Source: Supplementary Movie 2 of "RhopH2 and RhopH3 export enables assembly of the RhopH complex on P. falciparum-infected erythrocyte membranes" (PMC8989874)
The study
The authors tag RhopH proteins at their own gene loci in P. falciparum, the malaria parasite that grows and multiplies inside human red blood cells. RhopH2, RhopH3 and Clag3 make up the RhopH complex, which is linked to nutrient uptake by infected red cells. The authors ask where and when each protein is found during the blood-stage cycle.

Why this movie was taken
It is part of the basic description of RhopH3 in living parasites; a companion movie shows RhopH2. The parasite line expresses RhopH3 fused to the fluorescent protein mNeonGreen (green). Nuclei are stained with SiR-DNA (blue). No drug treatment is mentioned. A single field is shown, from overnight live Airyscan super-resolution imaging at 37 °C, covering late blood stages. Frames are 20 min apart; the printed clock (hours:minutes) runs from 00:00 to 09:40. Scale bar 2 µm. Whether each frame is a single optical section or a projection is not stated for the movie.

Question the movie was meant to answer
Where is RhopH3 located in the parasite-infected cell, and does its distribution change over the hours filmed?

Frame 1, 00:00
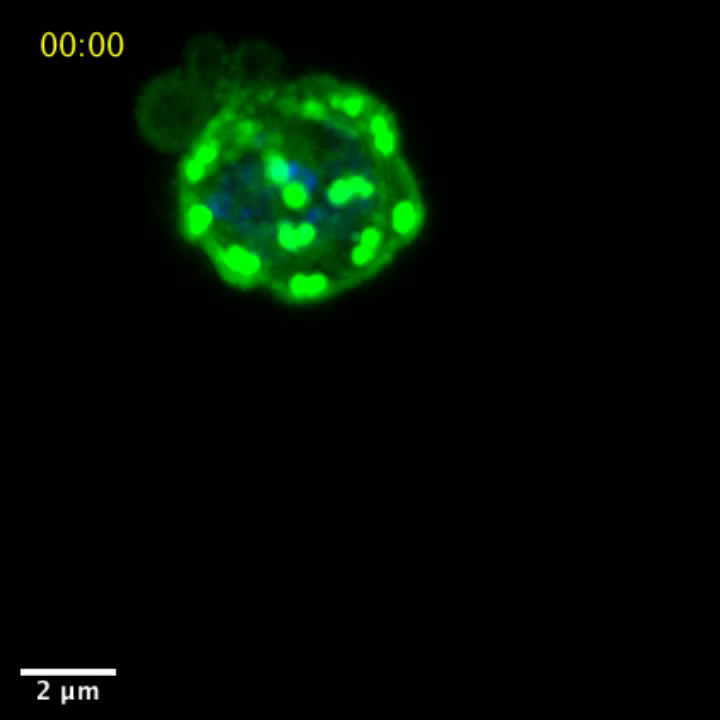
This is a human red cell occupied by a late-stage *P. falciparum* parasite, a schizont, which copies its nuclei repeatedly and then divides into merozoites that burst out to invade new cells. Each merozoite carries paired apical secretory organelles, the rhoptries. From other work, RhopH3 is made late in the cycle, packed into rhoptry bulbs and discharged at invasion; the complex then moves across the vacuole membrane to the host red cell membrane, where it supports nutrient uptake (PMC7840181). RhopH3-mNeonGreen could therefore report both a stored pool for the next invasion and a working pool delivered by the last one. The movie asks where these pools lie and whether they shift.

The parasite has already loaded much RhopH3 into compact stores: a dozen or so intense foci, several of them doublets, fit developing rhoptries, probably pairs, though no second rhoptry marker confirms it. SiR-DNA is weak and patchy between them, so individual nuclei cannot be counted and completed division cannot be judged. A fainter RhopH3 rim encloses the roughly 5 µm body, and dim round outlines bulge from one side. The rim may be host membrane, vacuole membrane or both, so the bulges could be blebs of host membrane or extensions of the vacuole membrane into the host cell; RhopH3 alone does not tell them apart.

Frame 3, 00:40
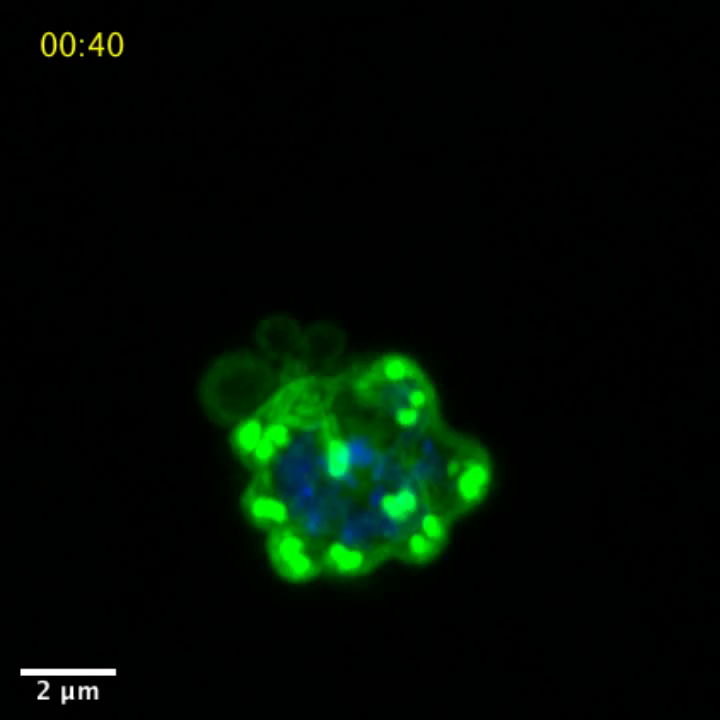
The schizont is moving towards, or through, segmentation: its smooth outline scallops by 00:20 and becomes deeply lobed by 00:40, with a RhopH3 doublet or cluster near the tip of most lobes. SiR-DNA stays mainly inside this ring. Rhoptries outward and DNA inward is the arrangement expected when each merozoite buds apical end first, so the lobes are probably forming or finished merozoites pressing on the membranes around them.

The RhopH3 rim follows the lobes, and folded lines appear beside the blebs, as if the enclosing membrane has gone slack. Host membrane collapsing onto the merozoites, as happens before egress in other recordings, could therefore produce the same shape; without a plasma membrane marker, the two cannot be separated.

The foci stay intense, the blebs remain attached and no merozoite escapes. RhopH3 is thus rearranged along with its rhoptry-like stores, with no visible sign of discharge. Two foci still lie centrally, probably belonging to merozoites facing up or down.

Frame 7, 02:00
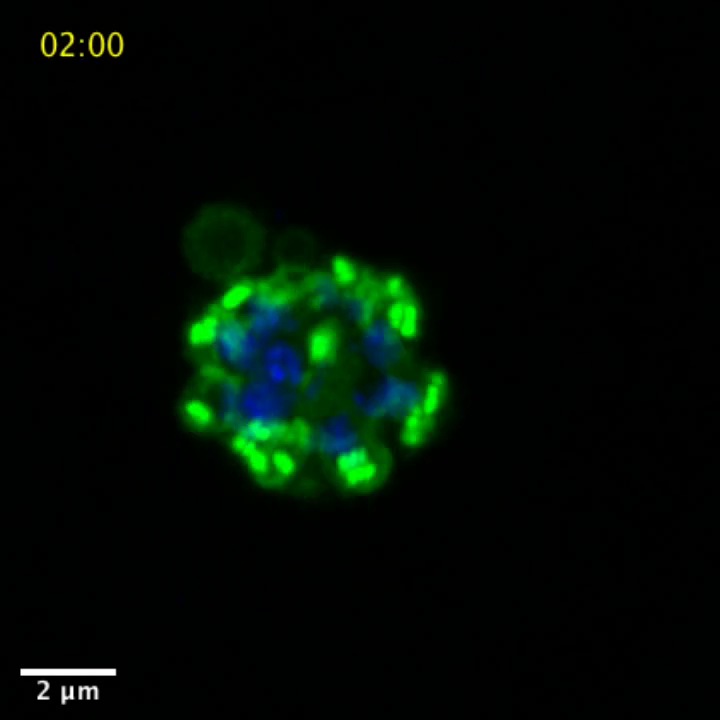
The schizont is most likely well into segmentation, with RhopH3 still stored at the merozoite apices. SiR-DNA, earlier a patchy mass, separates into discrete clumps around a weakly stained centre by 01:20 to 02:00, and most clumps sit just inside a RhopH3 cluster, as expected if each bud is receiving its own nucleus. The empty centre is probably residual cytoplasm and the food vacuole, unlabelled here.

The RhopH3 stores change from mostly rounded doublets to narrower rods, often side by side. Rhoptries elongate as they mature, so this may be maturation, although merozoites turning in the focal plane would also change their profiles.

The RhopH3 rim fades and becomes discontinuous by 02:00, while the folded membrane near the blebs flattens; bleaching or focus could contribute, so loss of RhopH3 from that membrane is unproven. The cell has rounded again without releasing merozoites, which weakens my earlier suggestion of collapse just before egress.

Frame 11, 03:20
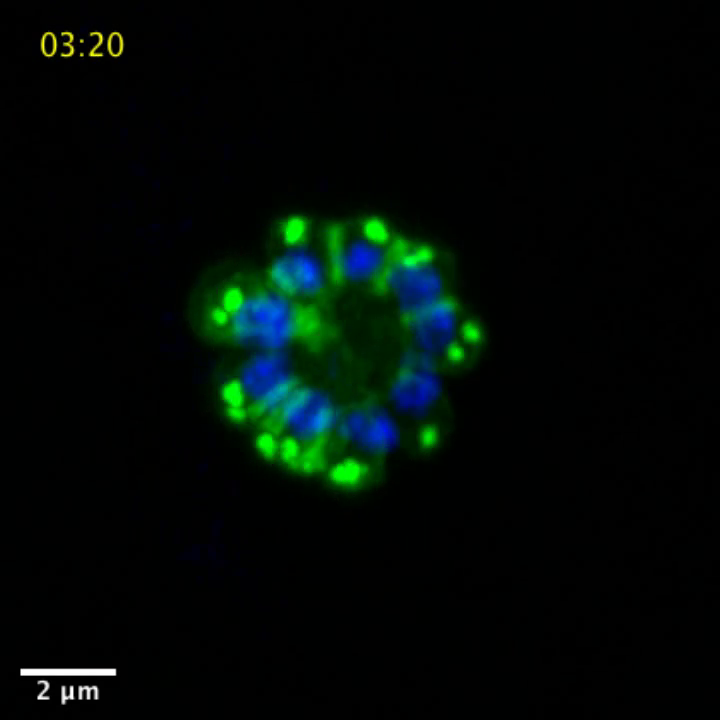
The schizont now has the layout of a nearly or fully segmented parasite: about nine compact nuclei form a rosette around a DNA-free core, most with a RhopH3 store on the outward side. One nucleus and one apical rhoptry set per daughter is what invasive merozoites need, although complete cytokinesis cannot be seen without a plasma membrane marker. Sharper SiR-DNA may reflect chromatin compaction, but dye uptake or a more equatorial view could contribute.

Fainter RhopH3 lines now run radially between neighbouring nuclei, clearest from 02:20. They probably mark membrane or vacuolar space folded between merozoites, so the weaker pool seems partly to follow the deepening clefts rather than simply vanish. The central focus gives way to a diffuse patch, perhaps residual-body material or a merozoite leaving focus.

The rod-like stores return to round doublets by 03:20, so I withdraw elongation as likely maturation; turning pairs explain it better. The large bleb now surrounds one merozoite's apex, but none has escaped.

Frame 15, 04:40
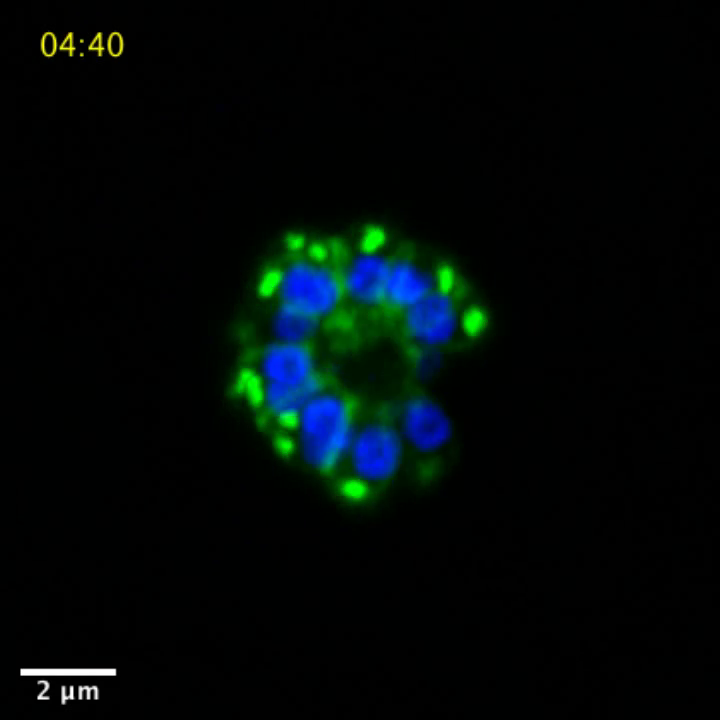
The schizont is holding fully or nearly formed daughters inside a still-closed parasite, and they shift against one another without egress. SiR-DNA now marks rounder, brighter nuclei, several with a paler interior, perhaps chromatin packed toward the nuclear edge; continued dye uptake could explain the brightness. Overlapping profiles suggest more daughters than the nine or so I counted earlier.

The rosette opens on one flank as a nucleus dims between its neighbours, and on the opposite side a nucleus fades along with its RhopH3 store after 04:00. Paired fading suggests merozoites moving out of the focal plane. One further merozoite loses most of its apical RhopH3 while its nucleus stays sharp; tilting of its apex is the likelier cause, though local loss cannot be excluded.

The large bleb is gone by 03:40, perhaps absorbed as a merozoite pushed into it. The weaker RhopH3 persists in the clefts and as closed outlines around individual daughters, so the enclosing membrane or vacuolar space now follows each merozoite closely. Diffuse RhopH3 also persists in the centre, beside a round excluded area that is probably the food vacuole. Most rhoptry-like stores remain intense, so there is no sign of general discharge.

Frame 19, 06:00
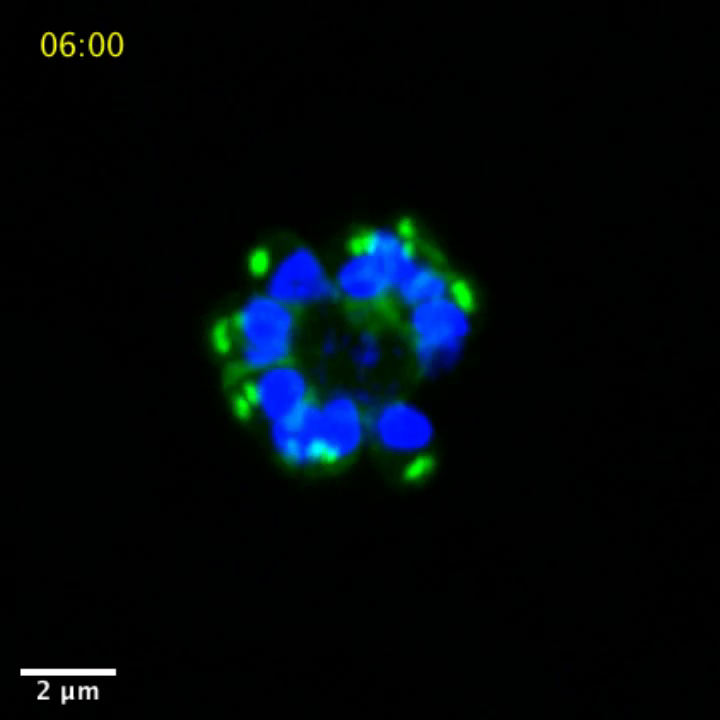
The schizont still holds its daughters together, and they keep turning and sliding without egress or general RhopH3 discharge. The merozoite whose apical RhopH3 had faded at 04:40 regains a bright, elongated store by 05:20, so tilting, not local loss, explains that fading. Several stores now resolve into close doublets, as expected for paired rhoptries; from 05:40 one lies over a nucleus, so that merozoite probably points toward or away from the viewer.

Faint RhopH3 outlines wrap individual bulging merozoites, and a clear fold persists between two neighbours. The weaker pool therefore still marks membrane draped around the daughters, probably vacuolar or host membrane, while clefts between merozoites widen.

Nuclei take a marked step up in SiR-DNA: their signal rises by roughly 40% between 04:40 and 05:20, then levels off with about half the nuclear area at the display limit. They lose their paler interiors as this happens. Faster dye entry or accumulation would explain it, and the weaker RhopH3 pool stays in place, so no large breach of the membrane around the daughters accompanies it; saturation hides any chromatin change. Small SiR-DNA specks shift within the central, RhopH3-poor area, probably dye or stray signal associated with food-vacuole haemozoin rather than nuclei.

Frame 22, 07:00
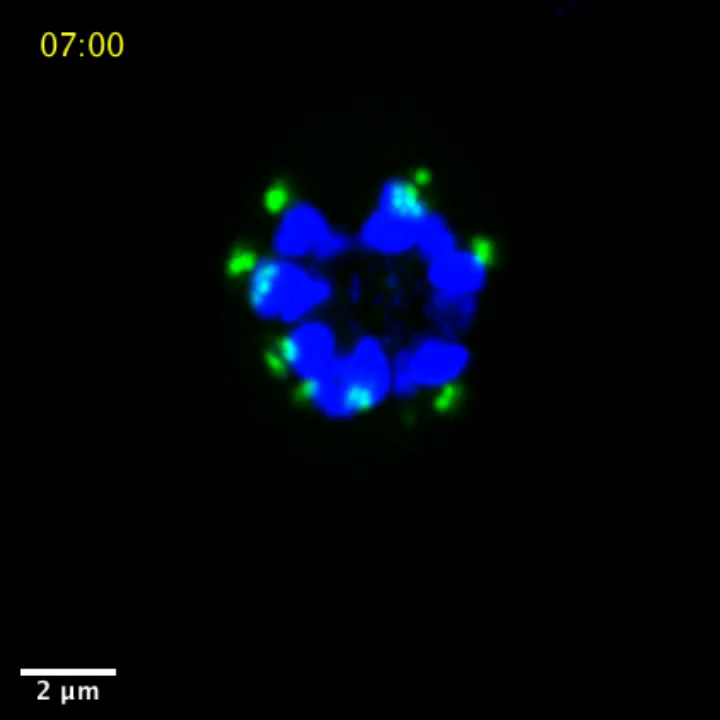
The schizont has probably broken open its vacuole while the host red cell still holds the contents. Until 06:40, RhopH3 arcs balloon around several merozoites and diffuse RhopH3 fills part of the centre. By 07:00 about two thirds of this weaker signal has gone, and a very faint, even RhopH3 haze fills a smooth oval of about 8 by 6 µm that reaches well beyond the daughters. The oval was absent 20 minutes earlier and has the size and shape of a host red cell. RhopH3, or a fluorescent fragment of it, has therefore probably spilled from around the daughters into the host cytoplasm. That places much of the weaker pool in or on the vacuole and makes it at least partly soluble. Neither bleaching nor a focus change would create such a haze.

SiR-DNA rises only slightly in this step. The nuclei were already close to saturation and look purer mainly because the RhopH3 over them is lost, so the dye does not report a new opening here.

In other recordings, the vacuole membrane ruptures first and the host membrane follows within minutes (PMC13183284), so this fits the start of egress; permeabilisation of dying parasites could also release the protein. The merozoites stay in a rosette around the food-vacuole area, and most apical stores persist, some a little smaller. Rhoptry-like RhopH3 therefore outlasts the weaker pool.

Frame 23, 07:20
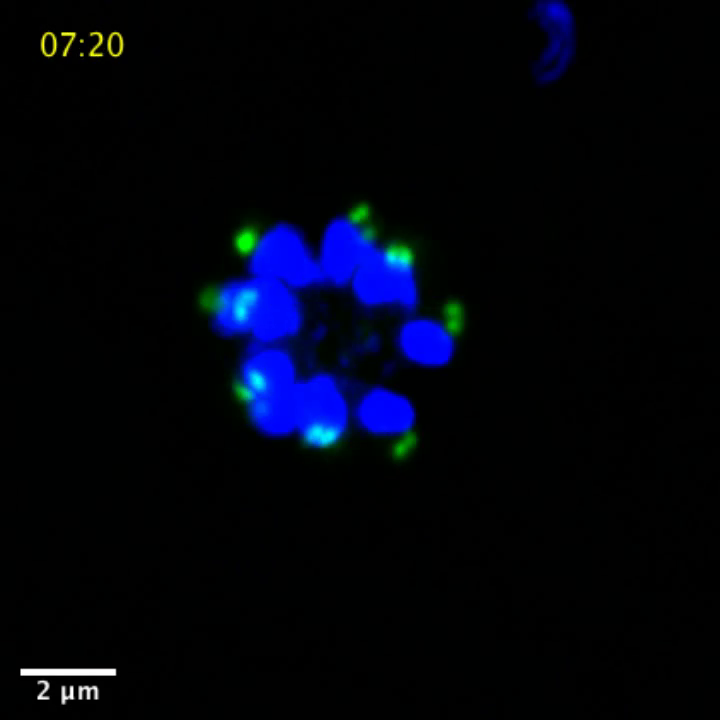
The host red cell has probably now become leaky as well: the RhopH3 haze that filled it at 07:00 is gone by 07:20, and neither rim nor arcs return. Vacuole opening followed by host leakage or rupture is the order of normal egress, but the daughters remain clustered. In other recordings merozoites usually scatter at once, although those without the vacuole protein SERA5 are held for minutes in partly ruptured membranes (PMC5500368). Failed dispersal or loss of viability could explain the cluster here; without a host membrane marker, pores and full rupture look the same.

The rosette shifts as a unit, probably still held by residual-body material, membrane remnants or simple adhesion. Its members also rearrange: one cleft narrows, while a dim nucleus disappears on the opposite flank and leaves its neighbours as separate, smooth ovals.

Most apical RhopH3 stores persist, several as close doublets consistent with paired rhoptries. Their total signal is about a third lower than at 07:00, and one store is blurred as well, so tilting or depth could explain this without discharge. A crescent of SiR-DNA without detectable RhopH3, glimpsed at 06:20, is again at the edge of the field, probably from another cell or debris.

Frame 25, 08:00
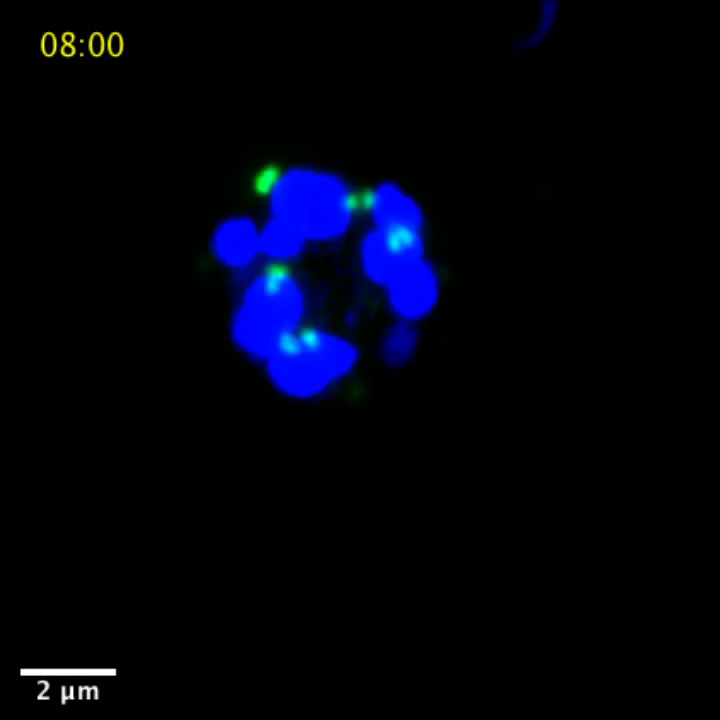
The daughters still have not dispersed an hour after the apparent membrane loss, which further favours stalled egress or lost viability, but they no longer keep a strict apex-out rosette. At 07:20 most nuclei had a RhopH3 store on the outward side. By 08:00 several stores lie over nuclei or on their inner side, and one nucleus stands nearly alone at the edge. The merozoites are probably tilting or rolling as their attachment to the residual body loosens, although the whole cluster also drifts and may roll as a unit.

Distinct RhopH3 stores drop from about nine to five or six, mostly by 07:40. Faint traces remain beside some nuclei that lost theirs, and a bright store reappears on the upper flank, so stores leaving the focal plane explain this better than discharge. A nucleus dimming on the opposite flank also fits a changed plane. Surviving doublets remain compact, consistent with intact paired rhoptries, but selective loss from individual merozoites cannot be excluded.

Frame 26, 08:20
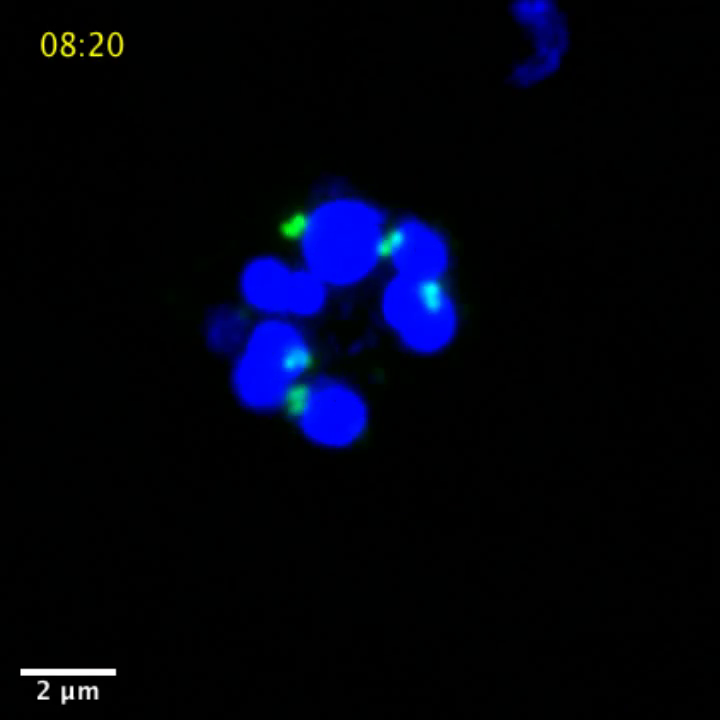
The daughters remain clustered 80 minutes after the apparent membrane loss, and most of this interval's change looks like the cluster rolling as one body. A dim nucleus drops out on one flank while faint ones appear on the opposite flank and at the top, as expected if the rosette tips through the focal plane. I therefore now give loosening of individual merozoites less weight, although one nucleus does separate from its neighbours, with a RhopH3 store in the gap.

About five RhopH3 stores persist, some turned or shifted but still compact and partly paired. This stability argues against continuing discharge and supports focus as the main cause of the earlier drop. No rim or arcs return.

The largest SiR-DNA profile, over 1.5 µm wide, is big for one merozoite nucleus; overlapping nuclei or saturation is likely, though swelling of dying parasites is possible. The crescent-shaped object moves in roughly the same direction as the cluster, so field drift probably explains much of their displacement.

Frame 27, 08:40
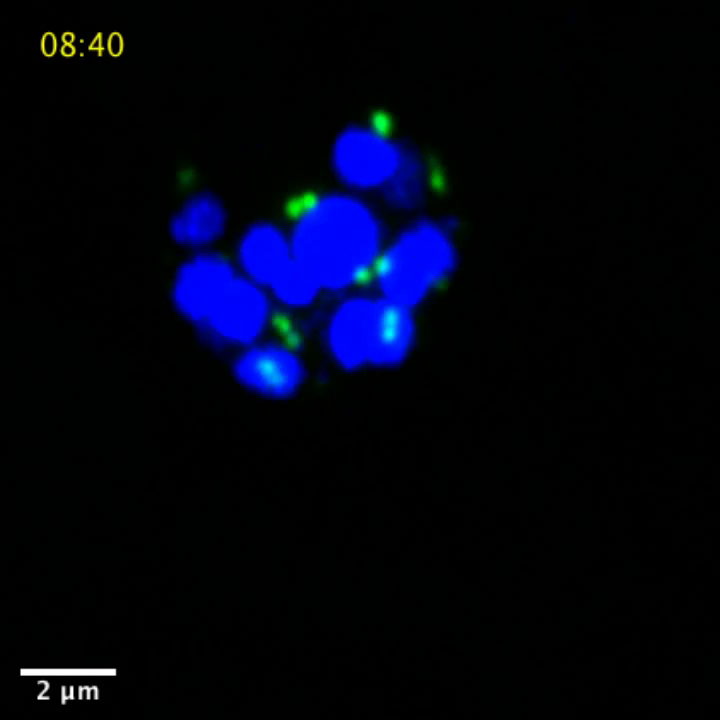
The merozoites are probably loosening from one another, although still not dispersing 100 minutes after the apparent membrane loss: the area their nuclei span grows by about a quarter in this interval. The broadest SiR-DNA profile stays almost in place while its RhopH3 doublet shifts by nearly half a micrometre along its edge and its neighbours rearrange: lower nuclei move inward, narrowing the central space, and a nucleus lies apart at the top with a RhopH3 store at its outer tip. A dim nucleus was already visible near there at 08:20, so it may have tipped into focus as well as moved outward. Uneven movement and the wider spread give loosening more weight than I allowed at 08:20, though a cluster flattening or tipping in depth could produce much of it.

About seven distinct RhopH3 stores are now visible, with fainter ones at the edge, and several resolve into close doublets consistent with paired rhoptries. This recovery strengthens focus, rather than discharge, as the explanation for the earlier drop. No RhopH3 rim returns, and the persistent cluster still suggests stalled egress or lost viability.

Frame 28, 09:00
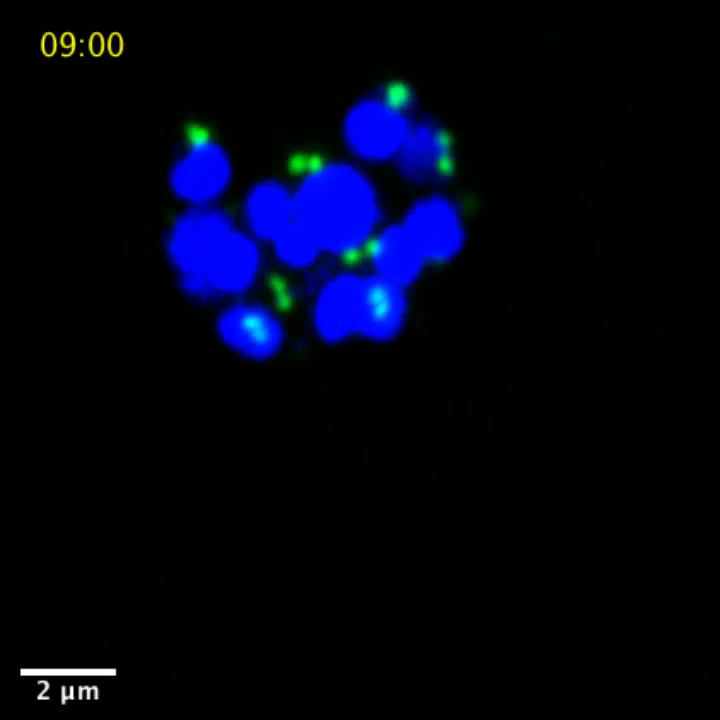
The daughters are still physically held together two hours after the apparent membrane loss: over this interval they drift and turn by a few degrees as one body, with neighbours keeping nearly the same spacing. Several RhopH3 doublets turn with them. Free merozoites would not stay in register like this, so residual-body material, adhesion or a remaining membrane probably binds them, and I again give less weight to the loosening I favoured at 08:40.

Two nuclei at the upper edge brighten along with their RhopH3 stores: one faint trace becomes an intense outward cap, and a blurred streak resolves into a doublet. This paired recovery fits merozoites tipping into focus, not new RhopH3 synthesis.

About eight RhopH3 stores are now distinct, most of them compact and several paired, so rhoptry-like stores persist without general discharge. The rim does not return. Stalled egress or lost viability remains likeliest, and neither can be distinguished here.

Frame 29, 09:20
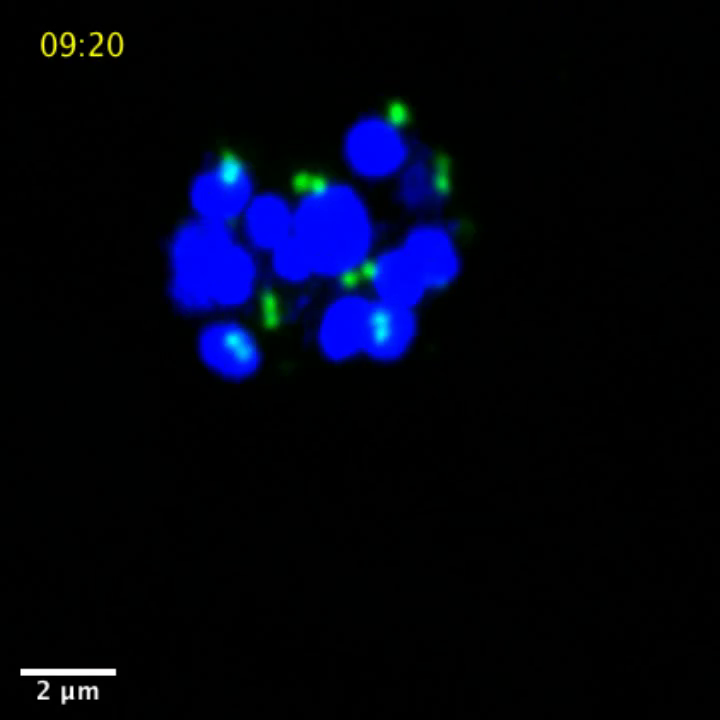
The daughters still have not separated, but the cluster is bending rather than moving as one block. Most merozoites drift together by about 0.4 µm and keep their spacing. The three nuclear groups on one flank swivel against them by roughly 15°: the topmost nucleus swings inward, the lowest swings outward, and the broad clump between them acts as the pivot. The RhopH3 doublet beside this flank turns the same way. This corrects my 09:00 claim of rigid one-body motion; the daughters are probably held by a flexible tether or adhesion, or by a slack membrane not seen here.

The swinging upper merozoite now carries its RhopH3 store partly over its nucleus, which fits tilting. A dim nucleus near the upper edge fades further while its RhopH3 pair persists as a streak, more likely depth change than DNA loss.

All eight RhopH3 stores remain, and no rim returns, so stored RhopH3 still shows no general discharge.

